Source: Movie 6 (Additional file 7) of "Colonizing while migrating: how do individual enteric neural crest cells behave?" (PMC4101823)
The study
The authors image explants of embryonic mouse gut in culture to follow individual enteric neural crest-derived cells (ENCCs), which migrate along the gut from rostral to caudal and also populate it. Some ENCCs become neurons and extend neurites during this migration.

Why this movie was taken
It is part of the description of ENCCs and neurites near the migratory wavefront, in untreated colon (E12.5 by the text). In Ednrb-hKikGR mice all ENCCs express KikGR, which changes from green to red when photoconverted. All ENCCs were converted except those within about 100 µm of the most caudal cell; red protein also spreads from nerve cell bodies into their caudally directed neurites. Converted cells can regain green as they make new protein. Green brightness is reduced. Single panel, projected confocal z-series, 40x objective, one image every 4 min; this 3 h excerpt starts 11 h after photoconversion. Caudal is to the right. The caption identifies a red neurite in the middle of the field. No scale bar is given.

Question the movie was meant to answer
How do migrating ENCCs and neurites behave relative to each other near the migratory wavefront?

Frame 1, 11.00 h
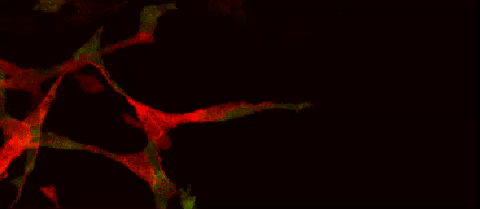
Enteric neural crest-derived cells (ENCCs) build the gut's nervous system by migrating caudally through the gut wall. From other work, GDNF signalling through RET promotes their advance, endothelin-3 acting on Ednrb helps keep them undifferentiated, and proliferation sustains the invading population. They travel mostly in contact, forming changing chains, while some have already begun neuronal differentiation and extend neurites, commonly caudally. Because every ENCC carries KikGR and all but the most caudal were photoconverted, converted protein marks cells, and neurites of cells, that lay farther rostral 11 h earlier. The experiment asks whether neurites near the front lead, follow or share paths with migrating cells.

At this point the ENCCs form an open network, with cells meeting at junctions and gaps of uncolonised tissue between strands. One chain projects caudally beyond the rest into territory without labelled cells. Its tapering tip carries mainly unconverted KikGR, consistent with a cell from the original front, while strongly converted material lies directly behind and alongside it. Converted and unconverted cells are therefore already intermixed near the wavefront, although new KikGR synthesis could blur their origins. Thin converted processes also run along or between cells; some are probably neurites, but a still frame cannot separate them from stretched migrating cells.

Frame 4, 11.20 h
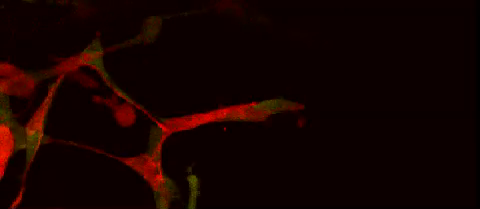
The ENCCs are moving cell bodies along the chain without lengthening it. Over 12 minutes the unconverted body shifts caudally toward the chain's end and converted cytoplasm follows, yet the tip gains no ground and perhaps retracts slightly. A thin converted process now projects just beyond the unconverted body, so the leading end is no longer purely unconverted; the two probably slid past each other.

At the junction behind, one converted ENCC does the opposite: it withdraws from its neighbours, rounds up in the uncolonised gap and keeps a short process pointing rostrally. This shows that individual ENCCs can leave a chain and move backward while others advance; rounding before division is possible, but no division is seen.

Its departure, with the caudal shift of the chain cells, exposes a slender converted strand through the junction, a good neurite candidate beside unconverted cells. Elsewhere, an unconverted cell in the upper chain extends a fine caudal process.

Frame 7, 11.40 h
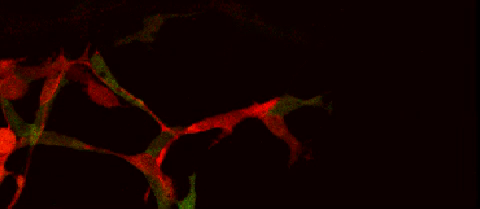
The chain's leading end now splits into two competing fronts. The unconverted ENCC pushes a process with a forked tip caudally, reversing the earlier stall, while a converted cell beside it sends a broad, filopodia-tipped process off to one side into uncolonised tissue. A smaller converted branch sprouts behind them. Such protrusions probably use actin to probe the matrix. Behind, the converted cell body shifts caudally, thinning its link to the junction to a narrow tether.

Elsewhere, cells follow slender converted processes. Unconverted cytoplasm spreads caudally along the upper strand, and an unconverted body moves onto the thin lower bridge, previously almost bare. This fits ENCCs using neurites as tracks, though stretched cells could serve too. The converted strand beside the junction persists while its bright thickening shifts, keeping it a neurite candidate.

The rounded cell elongates, moves rostrally and comes alongside the upper chain without dividing, so its rounding now looks like part of migration. The outlying unconverted cell loses its visible link to the network, showing that contacts are temporary.

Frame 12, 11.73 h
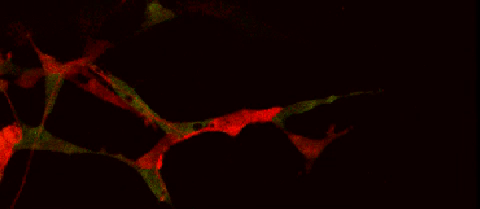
The front gains ground as its cells separate in role: the unconverted leader stretches a long, thin process caudally, its forked tip replaced by a fine taper. The converted cell beside it pulls its body into uncolonised tissue, almost detaches, then turns a process caudally, so the two probing fronts are now nearly separate cells. Behind them, the bright converted cell's side protrusion thickens into a spike, then retracts to a blunt bump as its body moves caudally, suggesting that a protrusion without a lasting foothold is withdrawn.

Unconverted cytoplasm meanwhile advances onto the tether, probably a cell from the junction, where converted cytoplasm takes its place. It moves alongside a slender converted strand, again consistent with cells following a neurite, though that strand could be the converted cell's trailing tail.

On the upper strand, the formerly rounded converted cell reverses to move caudally beside an unconverted one, so its rostral excursion was temporary. More rostrally, a straight, thin converted process stays in place as cells around it change, supporting a neurite.

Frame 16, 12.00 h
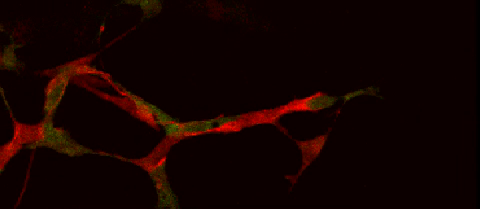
The front now advances by bringing its cell bodies forward. The unconverted leader moves its body caudally along its own extended process, while its tip briefly reaches farther as a fine filament and then retracts to a fork, gaining nothing overall. The bright converted ENCC behind elongates into the vacated stretch, absorbing its blunt bump. Cells probably follow a path already probed and adhered to.

The side cell abandons its caudal process, swings a thin one up to the leader's neck and sends another into uncolonised tissue. It keeps its rostral tether, so it closes a new mesh rather than separating.

Similar contacts re-form rostrally: a straight converted process now spans to the outlying unconverted cell, and a converted cell pushes into the unconverted junction. On the upper strand, both cell bodies slide caudally beside a slender converted strand that persists through the junction into the chain, strengthening the case that ENCCs are following a neurite.

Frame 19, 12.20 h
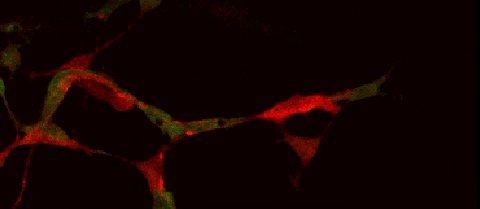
The front now advances as a cell pair. The unconverted leader carries its body through the narrow neck into its forward process, and its tip regains a modest lead as a fine filament. The bright converted ENCC behind pulls in its rear and thickens, probably by actomyosin contraction, while its front reaches the leader's vacated position. Only a slender converted strand, partly flanking an unconverted cell, still links it to the chain. This could be a neurite or its trailing tail.

The side cell gains no ground. Its rostral tether shortens and broadens, while a short rostral spur grows and retracts, so its contacts probably restrain it.

Rostrally, the upper strand's converted cell withdraws its caudal end and rounds, although its unconverted neighbour stays near the junction. Another converted ENCC moves into the lower branch, exposing a thin strand with bright, beadlike swellings; this could be a neurite, but a process stretched behind the departing cell could also look beaded. On the lower bridge, unconverted cytoplasm retreats as converted cytoplasm extends, showing that cells use the same path in both directions.

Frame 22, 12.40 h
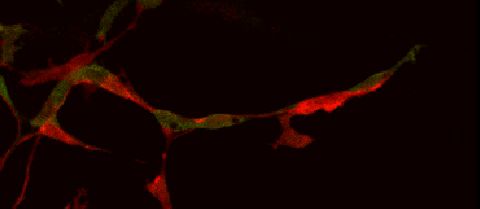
The front makes its fastest gain so far, as the unconverted leader stretches its body into a long spindle and extends its fine process well caudally, ending in a small spread tip. The bright converted ENCC keeps pace and slides a thin edge along the leader's flank, so it probably uses its neighbour as a substrate. An unconverted cell behind follows, reaching a thin process to its rear beside the slender converted strand, and a second unconverted cell closes up behind from the junction. The strand now spans the gap, but could still be the bright cell's tail.

The side cell loses this contest of attachments: its strut to the leader thins and breaks, its outward process withdraws, and its body draws back toward the thickened rostral tether. The mesh it had closed reopens.

Elsewhere, the lower-branch ENCC moves away from the junction, leaving a slender, beaded converted strand, while the lower bridge breaks, so that link was probably a stretched cell process. On the upper strand, the rounded converted cell draws back rostrally instead of rejoining the traffic. A different ENCC, carrying both converted and new KikGR, passes it and spreads caudally.

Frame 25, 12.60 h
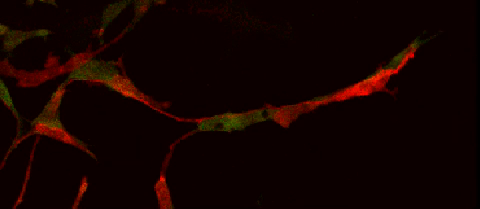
The front is consolidating: its cells draw together into one line, and their bodies move caudally faster than the tip. The bright converted ENCC slides along the unconverted leader until its leading edge almost reaches the leader's end, while the leader's spread tip narrows to a faint filament with only a modest gain. The converted cell also puts out a side process, withdraws it and grows another farther forward, so it still probes the matrix while using its neighbour as a substrate.

The side cell retracts its body into the chain behind this pair, abandoning its excursion but keeping contact with the others.

Two unconverted followers, now pressed end to end, glide caudally off the old junction, leaving a slender converted strand bare in their wake. The strand also runs rostrally beneath the upper-strand cells, apparently toward the straight process seen at 11.73 h, so it is much longer than a cell body. This favours a neurite used as a track, although overlapping processes are not excluded. The lower-branch strand bends caudally, its attachment travelling with the rear follower. Probably it adheres to that cell and is towed; whether it is a neurite or an ENCC's process is unclear.

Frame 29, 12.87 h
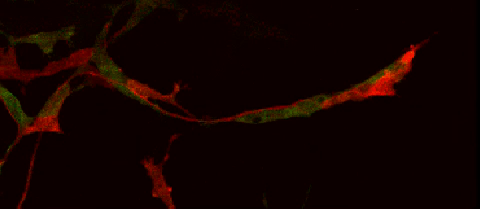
The front cells swap roles rather than gain ground. The bright converted ENCC slides past the unconverted leader, swells at the tip and sends out its own filament, which reaches no farther than the leader's did. The unconverted cell now lies along its flank, so leadership is not fixed by starting position. Its branched side process has been absorbed into a blunt edge. Cells behind keep arriving, with the former side cell and the two unconverted followers all gliding well caudally, compacting the chain behind a stalled tip.

The followers leave a longer stretch of slender converted strand bare, and the strand continues along their flank. This is now the best neurite candidate. The ENCC with both KikGR forms, next along the upper strand, extends a forked process, one branch meeting this strand, with unconverted cytoplasm beside it.

The lower-branch strand thins as the followers depart, then detaches and shortens toward its own ENCC, which sprouts processes. This supports towing under tension and shows that the strand was probably that cell's process, not a neurite. Rostrally, another converted ENCC extends, then withdraws, a long caudal process.

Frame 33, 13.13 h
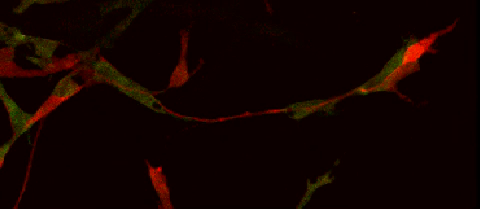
The front breaks its stall, with the bright converted ENCC now the clear leader: its rear draws forward, its body compacts, and its filament thickens into a process reaching farther caudally. The unconverted former leader stays pressed to its flank. A dimmer converted cell separates beneath them, probably the former side cell, and sends a thin process sideways into uncolonised tissue; my earlier outline of the bright cell probably included part of it.

The two unconverted followers shear apart: the front one probably merges with the rear of the front group, while the other lags and its blunt rear leaves a much longer slender strand bare. That strand holds its path across this cell toward the front group, while another unconverted ENCC advances onto it from the junction. Use of one stable process by at least two cells in turn strongly supports a neurite serving as a track, although its tip is hidden among front cells.

The forked converted ENCC instead leaves this path, pulling its body into the gap on a thin tether. Separately, an unconverted cell extends caudally into view, ending in a branched tip.

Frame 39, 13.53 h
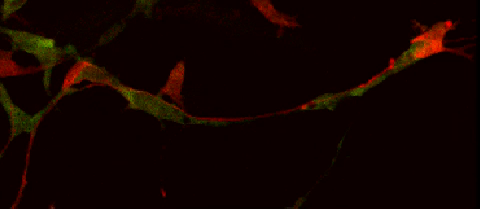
The front cells pull forward as a compact group, while the slender converted strand shows its own end behind them. As the converted bodies advance, the strand's bright swelling separates from them at the group's rear, then creeps caudally and becomes a small knob. A detached cell tail would probably recoil, so this is more likely a neurite tip, possibly a growth cone, trailing the cells rather than leading them.

The bright converted leader trades its single process for a fan of fine caudal ones, probably filopodia testing several directions, as the old process shortens. The side process is withdrawn, and the unconverted neighbour's bubble-like protrusion is transient.

Behind, traffic along the strand builds: another unconverted ENCC glides caudally with a thin process ahead, and a strongly converted and a mixed-label cell move together up to the upper junction. Their passage exposes an apparently continuous converted strand, running from the straight rostral process through this junction to the knob. It leaves the field rostrally and is longer than the field is wide, far too long to be a cell's tail, though bundled fibres are possible.

The forked ENCC draws in its outward process and re-anchors broadly on the chain. The lower unconverted cell retracts, leaving a fine filament.

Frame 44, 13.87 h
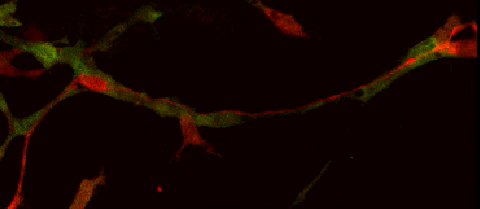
The candidate neurite resumes growth along the cells ahead of it. Its knob first rounds up beside the front group and barely advances, then flattens onto the unconverted cells and creeps caudally. This pause and renewed advance fits a growth cone using ENCCs as its substrate. A thin converted line also appears between the knob and the leader's rear; it could be new growth or the leader's trailing tail.

The converted leader replaces its fan of fine processes with a broad one that leaves the field, so its true tip is no longer measurable. As its body follows, the unconverted neighbour is exposed behind it.

Along the strand, the unconverted follower draws its rear forward onto the cells ahead while the next unconverted ENCC glides caudally, with others close behind. The lower unconverted cell's fine filament briefly lines up with a short protrusion from the chain, almost bridging the gap, then withdraws, so a link begins but does not hold.

The forked converted ENCC instead crosses the chain, pulls its body through and sends branched processes into uncolonised tissue on the other side. Contact with the neurite therefore does not oblige a cell to follow it.

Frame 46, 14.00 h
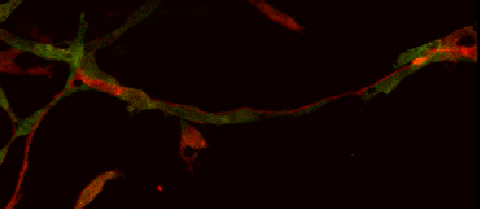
The neurite tip keeps creeping caudally while a cell beside it reverses, so the two do not simply move as one unit. Its knob swells and gains a little ground along the unconverted ENCCs, as the unconverted former leader first sends a spur rostrally, then spreads its body back past the knob. The thin converted line ahead becomes a separate bright segment, offset from the knob and joined to the leader. This favours the leader's trailing tail over neurite growth there.

Along the strand, the unconverted follower bunches up as its rear keeps drawing forward, gaining more ground than the knob before slowing. The next unconverted ENCC also advances, and the junction's converted cell stretches caudally behind a mixed-label one. Traffic is therefore compacting behind the front, with cell bodies moving faster than the neurite tip.

The forked converted ENCC draws in its branches and rounds up, keeping a thin link to the chain; exploration has stalled. At the junction, an unconverted cell sprouts a new process sideways into uncolonised tissue.

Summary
ENCCs colonise the gut by crawling in contact with one another while single cells probe, detach and rejoin. Some differentiate and grow neurites during this migration. At 11.00 h, a chain of mixed converted and unconverted cells projected from an open network. An unconverted cell led for most of the time until about 12.60 h. It advanced by extending a tapering process and then drawing its body along it, with a bright converted cell using its flank. At 12.87 h the tip stalled while the converted cell slid past, and by 13.13 h that cell led clearly; its processes reached the field edge by about 13.6 h. As the front group pulled ahead, a slender converted neurite was exposed from 12.40 h and spanned the gap by 13.13 h. It appears continuous with a straight process that persisted rostrally throughout, making a fibre longer than the field is wide. Its knob-like tip became distinct at 13.53 h and crept caudally to 14.00 h, while an unconverted cell behind covered about twice that distance along it. At least three unconverted ENCCs moved beside it. Not all progress was caudal: cells rounded, reversed, left the chain or withdrew from side excursions, while network links broke and re-formed.

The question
The movie answers this partly. Near the wavefront, the best-supported neurite trails the leading ENCCs, and its tip advances in contact with cells ahead (13.53–14.00 h). Behind them, other ENCCs migrate along the same neurite (12.60–14.00 h, clearest at 13.13 h). Migrating cells may therefore provide a substrate for neurite growth, and the neurite a path for later cells. Other work agrees that caudal neurites grow in close association with migrating ENCCs (PMC4370736), and the view that they follow a path laid down by advancing cells has been argued for this system (PMC4096386). The association is optional: the forked converted cell left the path at 13.13 h and crossed it at 13.87 h. One excerpt cannot show that either partner guides the other. The neurite's cell body is not identified and probably lies rostral to the field, its early tip was hidden among cells, it could be more than one bundled fibre, and shared matrix could guide both.

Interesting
1. Leadership changes by overtaking (12.60–13.13 h). This fits the "rotating leadership" described for ENCCs (PMC4096386), and contrasts with zebrafish trunk neural crest, where a Notch-defined leader directs each chain (PMC9129880). I am confident of the swap, but not of its cause. Track many fronts with mosaic membrane labels, and ablate leaders to see whether followers replace them.

2. Side protrusions often fail. The side cell returned to the chain (12.20–12.60 h); the forked cell re-anchored (13.53 h), then crossed and rounded up outside it on a thin link (14.00 h). Contact with other ENCCs may stabilise protrusions better than uncolonised matrix. β1-integrins act with N-cadherin in ENCC network organisation (PMC5131347). Confidence is moderate, from few cells. Compare protrusion lifetimes on cells, neurites and matrix, with and without N-cadherin or β1-integrin blockade.

3. Round, unlabelled spots travel inside moving cells and can last: one stayed with the front unconverted follower from about 11.5 to 12.9 h, another with the rear follower from about 12.3 to 14.0 h. Such persistence argues against chance gaps between overlapping cells and for vacuoles. Ordinary macropinosomes seem less likely, since in macrophages they shrink to about a fifth of their volume within 10 minutes (PMC9203271), but ENCCs may differ. Confidence is moderate that they are intracellular, low on identity. Image single z-planes with a membrane label, a lysosomal marker and fluorescent dextran.

